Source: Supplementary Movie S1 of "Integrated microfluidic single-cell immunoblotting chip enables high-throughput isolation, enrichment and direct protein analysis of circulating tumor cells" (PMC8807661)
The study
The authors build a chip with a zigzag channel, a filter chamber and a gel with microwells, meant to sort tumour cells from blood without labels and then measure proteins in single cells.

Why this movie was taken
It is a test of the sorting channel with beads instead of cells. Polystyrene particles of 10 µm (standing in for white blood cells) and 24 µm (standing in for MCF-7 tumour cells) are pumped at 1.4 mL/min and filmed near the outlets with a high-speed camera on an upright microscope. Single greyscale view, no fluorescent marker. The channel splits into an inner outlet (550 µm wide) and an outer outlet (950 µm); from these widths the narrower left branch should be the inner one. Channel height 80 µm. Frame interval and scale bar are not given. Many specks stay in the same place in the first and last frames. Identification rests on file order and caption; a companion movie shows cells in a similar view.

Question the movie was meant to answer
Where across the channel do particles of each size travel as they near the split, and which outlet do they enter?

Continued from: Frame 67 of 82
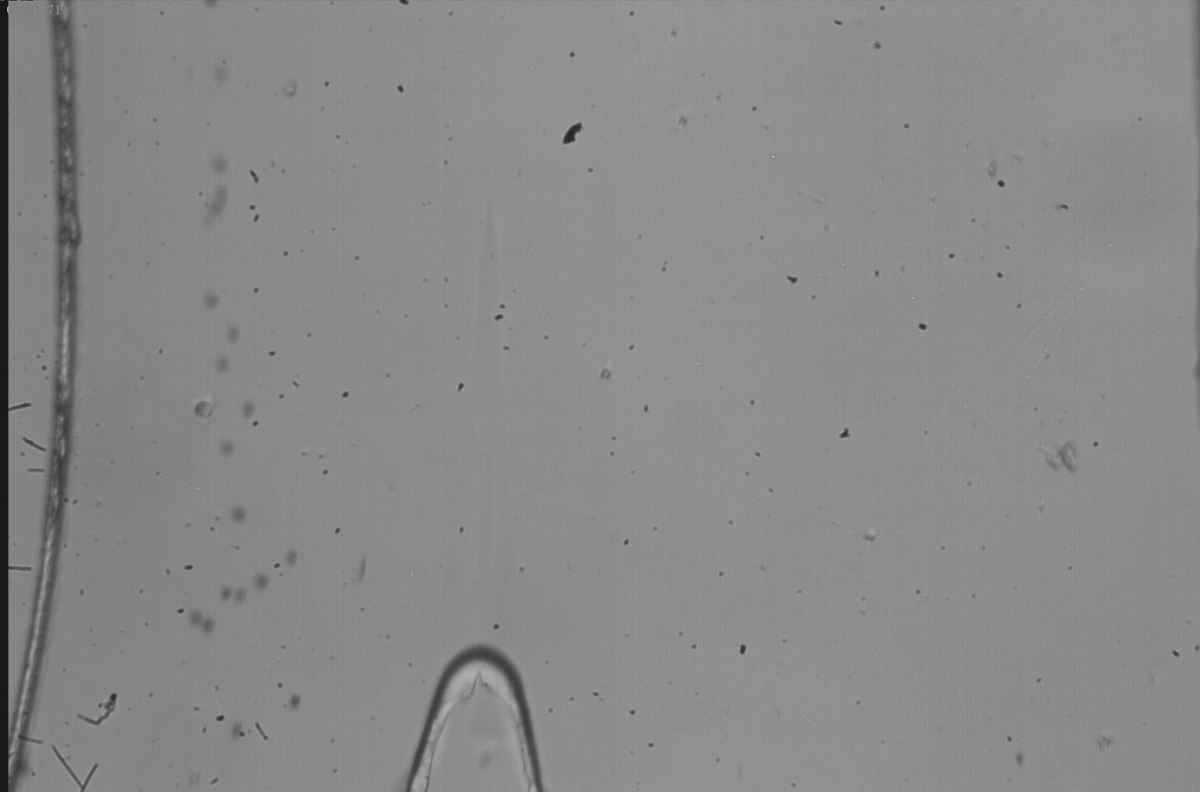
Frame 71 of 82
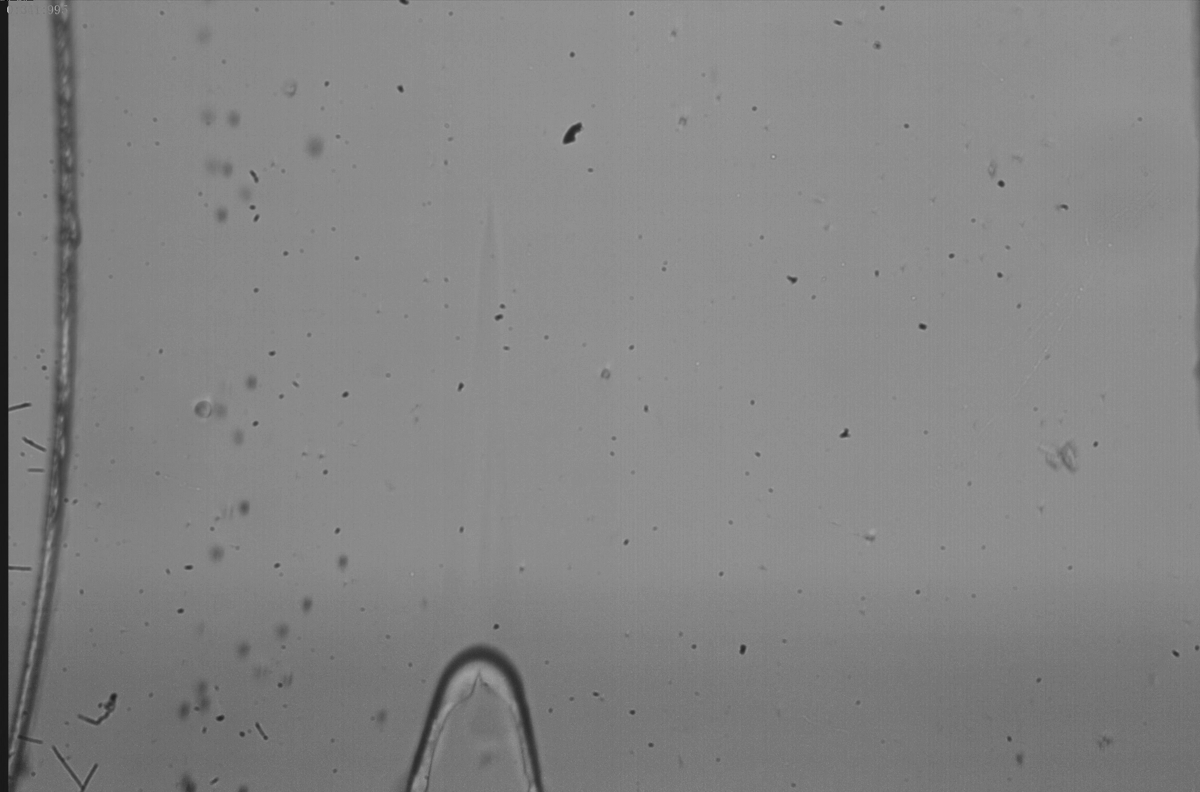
The split sent its outlying small beads inward over this interval, which fits simple streamline-following. One faint stray, about two-thirds of the way from the inner wall to the divider's line, drifted outward, then turned slightly back and lost about a third of its pace as the stream divided. It now lies beside the divider's inner face, inside the inner branch.

Three beads between it and the lane kept their order as an oblique row. Each covered about a seventh less distance in the latest step; the outermost still drifts outward, while the innermost has begun turning toward the wall. All are probably bound inward.

The elongated body I thought might be debris moved downstream toward the inner branch, so it was a smeared, travelling stray.

The lane has drained and refilled. One blurred upstream body looks about a third broader than a typical lane bead, but it is also faint and well short of the width of the clearly large bodies seen earlier. A defocused 10 µm bead is the likelier reading; it lies near paths that just went inward. No large bead is recognisable in the outer half.

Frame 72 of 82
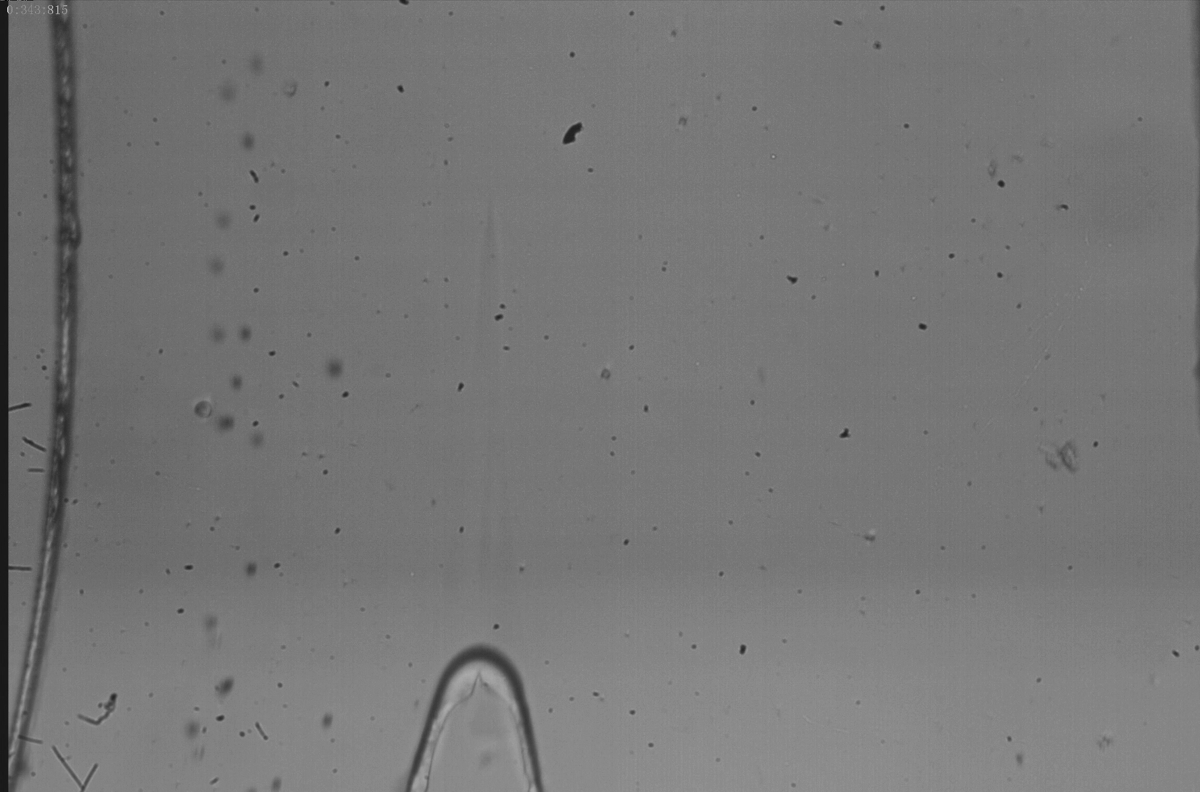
The split is drawing the beads between the lane and the divider into the inner branch. The outermost bead of the oblique row, which was still drifting outward, has turned toward the inner wall and travelled about a quarter less than upstream beads, as its stream spread at the branch mouth. Its neighbour appears to have moved inward too, and the stray beside the divider's inner face has left the view, most likely through that branch.

The blurred, broader body upstream kept pace with its smaller neighbours but drifted outward nearly twice as much. It has darkened and narrowed slightly since the last frame, as a small bead coming toward focus would, and it remains far from the nearly twofold width of the clearly large bodies. It is now close to the course of the row bead that just turned inward, so it too will probably enter the inner branch, which is where a 10 µm bead belongs.

Two lane beads upstream may now overlap, one having caught the other, as different depths would allow. About four new beads keep the lane supplied. No large bead is clearly recognisable in the outer half.

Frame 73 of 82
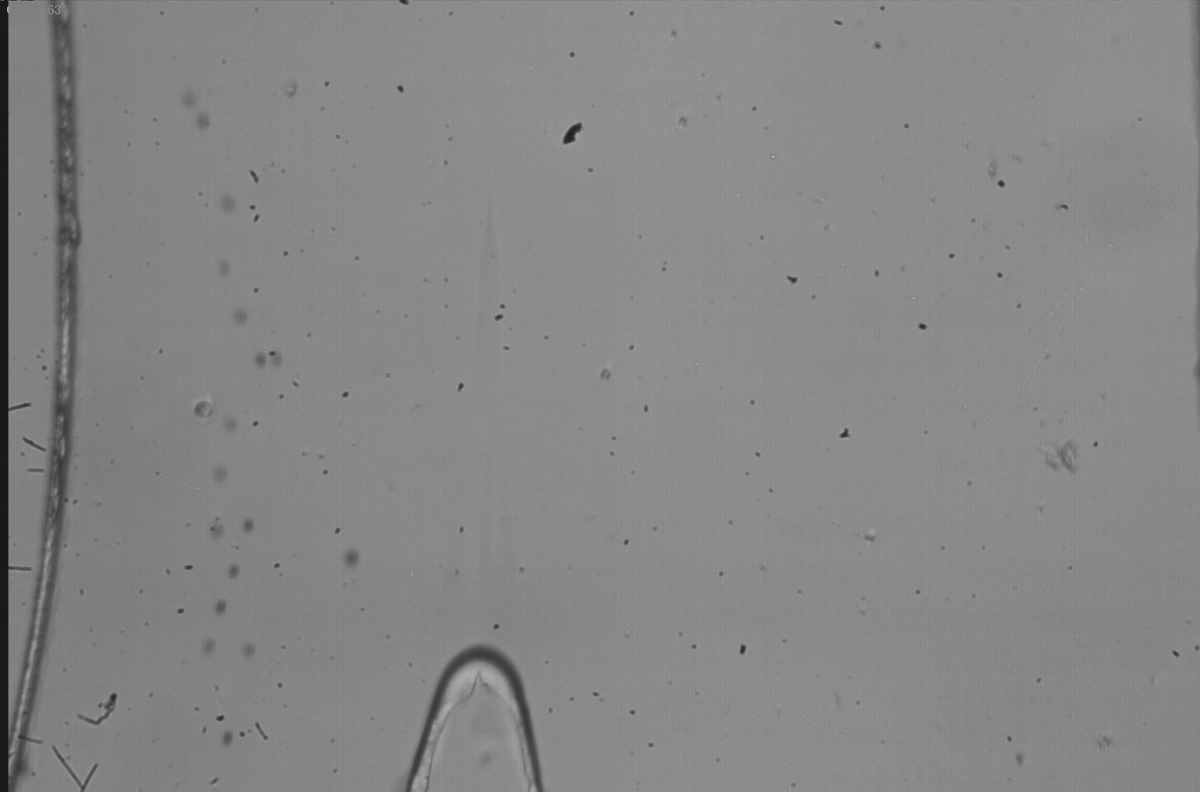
The inner stream is still carrying the broader body toward the inner branch, and it shows no sign of crossing to the large-bead route. It kept pace with sharp lane beads nearly abreast of it and drifted outward by less than a tenth of its downstream travel. It remains well inward of the tip, close to where row beads turned back. It now looks round and single and has narrowed again, to within the range of lane beads. That makes it most likely a 10 µm bead that was blurred upstream, so its inward course is no sorting loss.

Within the lane, the suspected overlap appears to have resolved into a sharper bead and a fainter one ahead of it, nearer the wall. Another faint bead travelled about a tenth farther than sharper neighbours, so it probably rides at a faster depth. A bead nearing the mouth covered less distance and turned toward the wall, as the stream widened.

The beads by the mouth have left, and the newest arrivals ride nearer the wall. The outer half carries no recognisable large bead, so size separation gains no support here.

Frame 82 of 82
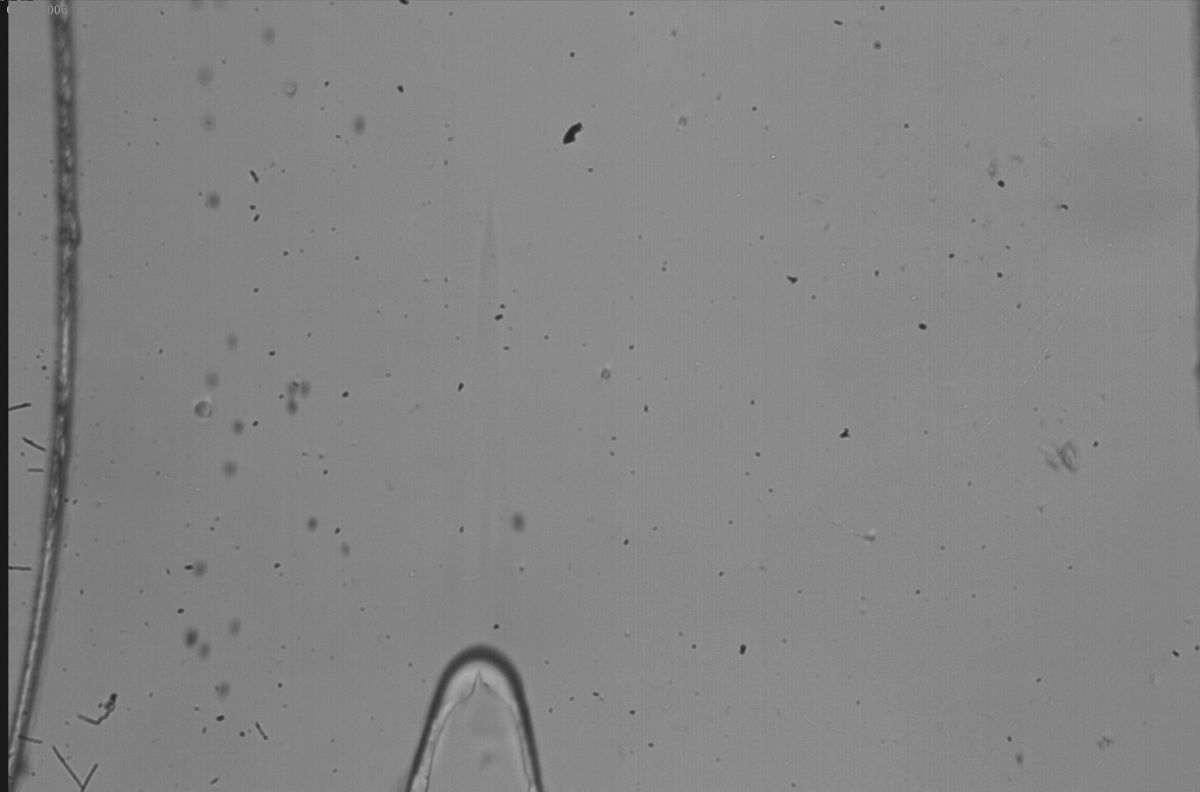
The sorter ends by again sending a clearly large body along the outer route, which supports separation by size. Nearly twice as wide as the lane beads and two-lobed like the earlier large ones, it entered well outside the divider's line and drifted outward to the outer branch's mouth, so it is probably a 24 µm bead.

Three smaller dark bodies also came through near the divider's line. The first two followed almost the same curve outward and were clear of the tip when last seen. The third began slightly inward but has already crossed the tip's line, so it will probably follow. They are only slightly wider than lane beads and narrowed as they sharpened, so they are probably stray 10 µm beads contaminating the outer outlet. A very faint, broad body also crossed the outer half faster than the rest; it could be a strongly defocused bead or debris.

The inner lane drained and refilled, still feeding the inner branch. The broader body of the previous frame turned toward the inner wall and entered that branch. Overall, small beads mostly go inward and every clearly large one went outward, but few large beads were tracked, so recovery cannot be measured firmly here.

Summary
No living cells are present: rigid beads stand in for blood cells, so the system tests sorting by size and flow. Upstream of the view, inertial lift and secondary flow at the bends probably place beads at size-dependent lateral positions; the split then collects them. The on-screen clock gives about 1.82 ms per frame, so the movie spans about 147 ms. If branch widths set the scale, lane beads move at roughly 0.16 m/s and large ones at 0.19 m/s or more, in line with the pumped flow. From frame 1, a lane near the inner wall fed the inner branch, emptying and refilling through frame 82 while keeping its position. Five clearly large bodies, nearly twice lane-bead width and alike in appearance, crossed the outer half: one at frames 17–19 beside a lane-sized companion, three singly between frames 41 and 49, and one at frames 77–79. All reached the outer branch's mouth. Strays marked the dividing streamline: one stalled at the tip (frame 37), one slid inward (frames 50–54), a faint one crept down the divider's inner face (frames 56–62), and others passed outward.

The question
Answered for direction, not for performance. Small bodies, probably 10 µm beads, travel in a lane near the inner wall and enter the inner branch; about 340 passed that way. Clearly large bodies, probably 24 µm beads, enter near mid-width, drift outward and take the outer branch; all five did so (frames 19, 43–49, 79). This agrees with zigzag simulations of smaller beads, where large particles focus toward the centreline and small ones toward the walls (PMC6851121). At least fourteen bodies of roughly lane-bead width also went outward, about 4% of the small ones, so the outer stream is enriched rather than pure. Size is inferred from blurred widths and five large beads are too few to measure recovery.

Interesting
First, some small strays starting inward of the tip crossed into the outer branch (frames 3, 25, 46, 60). The dividing streamline therefore lies inward of the tip upstream, which could let white cells contaminate the tumour-cell outlet, where here they outnumbered large beads. I am confident of the crossings and fairly confident of their size. Fluorescent 10 µm beads, counted at both outlets while outlet resistance is varied, would test this.

Second, lane beads differed in speed and focus, and some apparently passed one another (frames 19–21). Lateral focusing may leave cells at different depths and shear rates. I am moderately sure, since some matches are ambiguous. Depth-resolved particle tracking would test it.

Third, several bodies looked moderately broad (frames 54–56, 71–74, 75–77) but narrowed toward lane-bead width as they sharpened, so they are probably defocused 10 µm beads; one entered the inner branch and the others headed outward. Apparent width can thus mislead by about a third, though the clear large class stands apart. My confidence is moderate, since small clusters are possible. Size-coded fluorescent beads would settle it, and MCF-7 cells with and without stiffening would show whether deformability shifts the lanes.

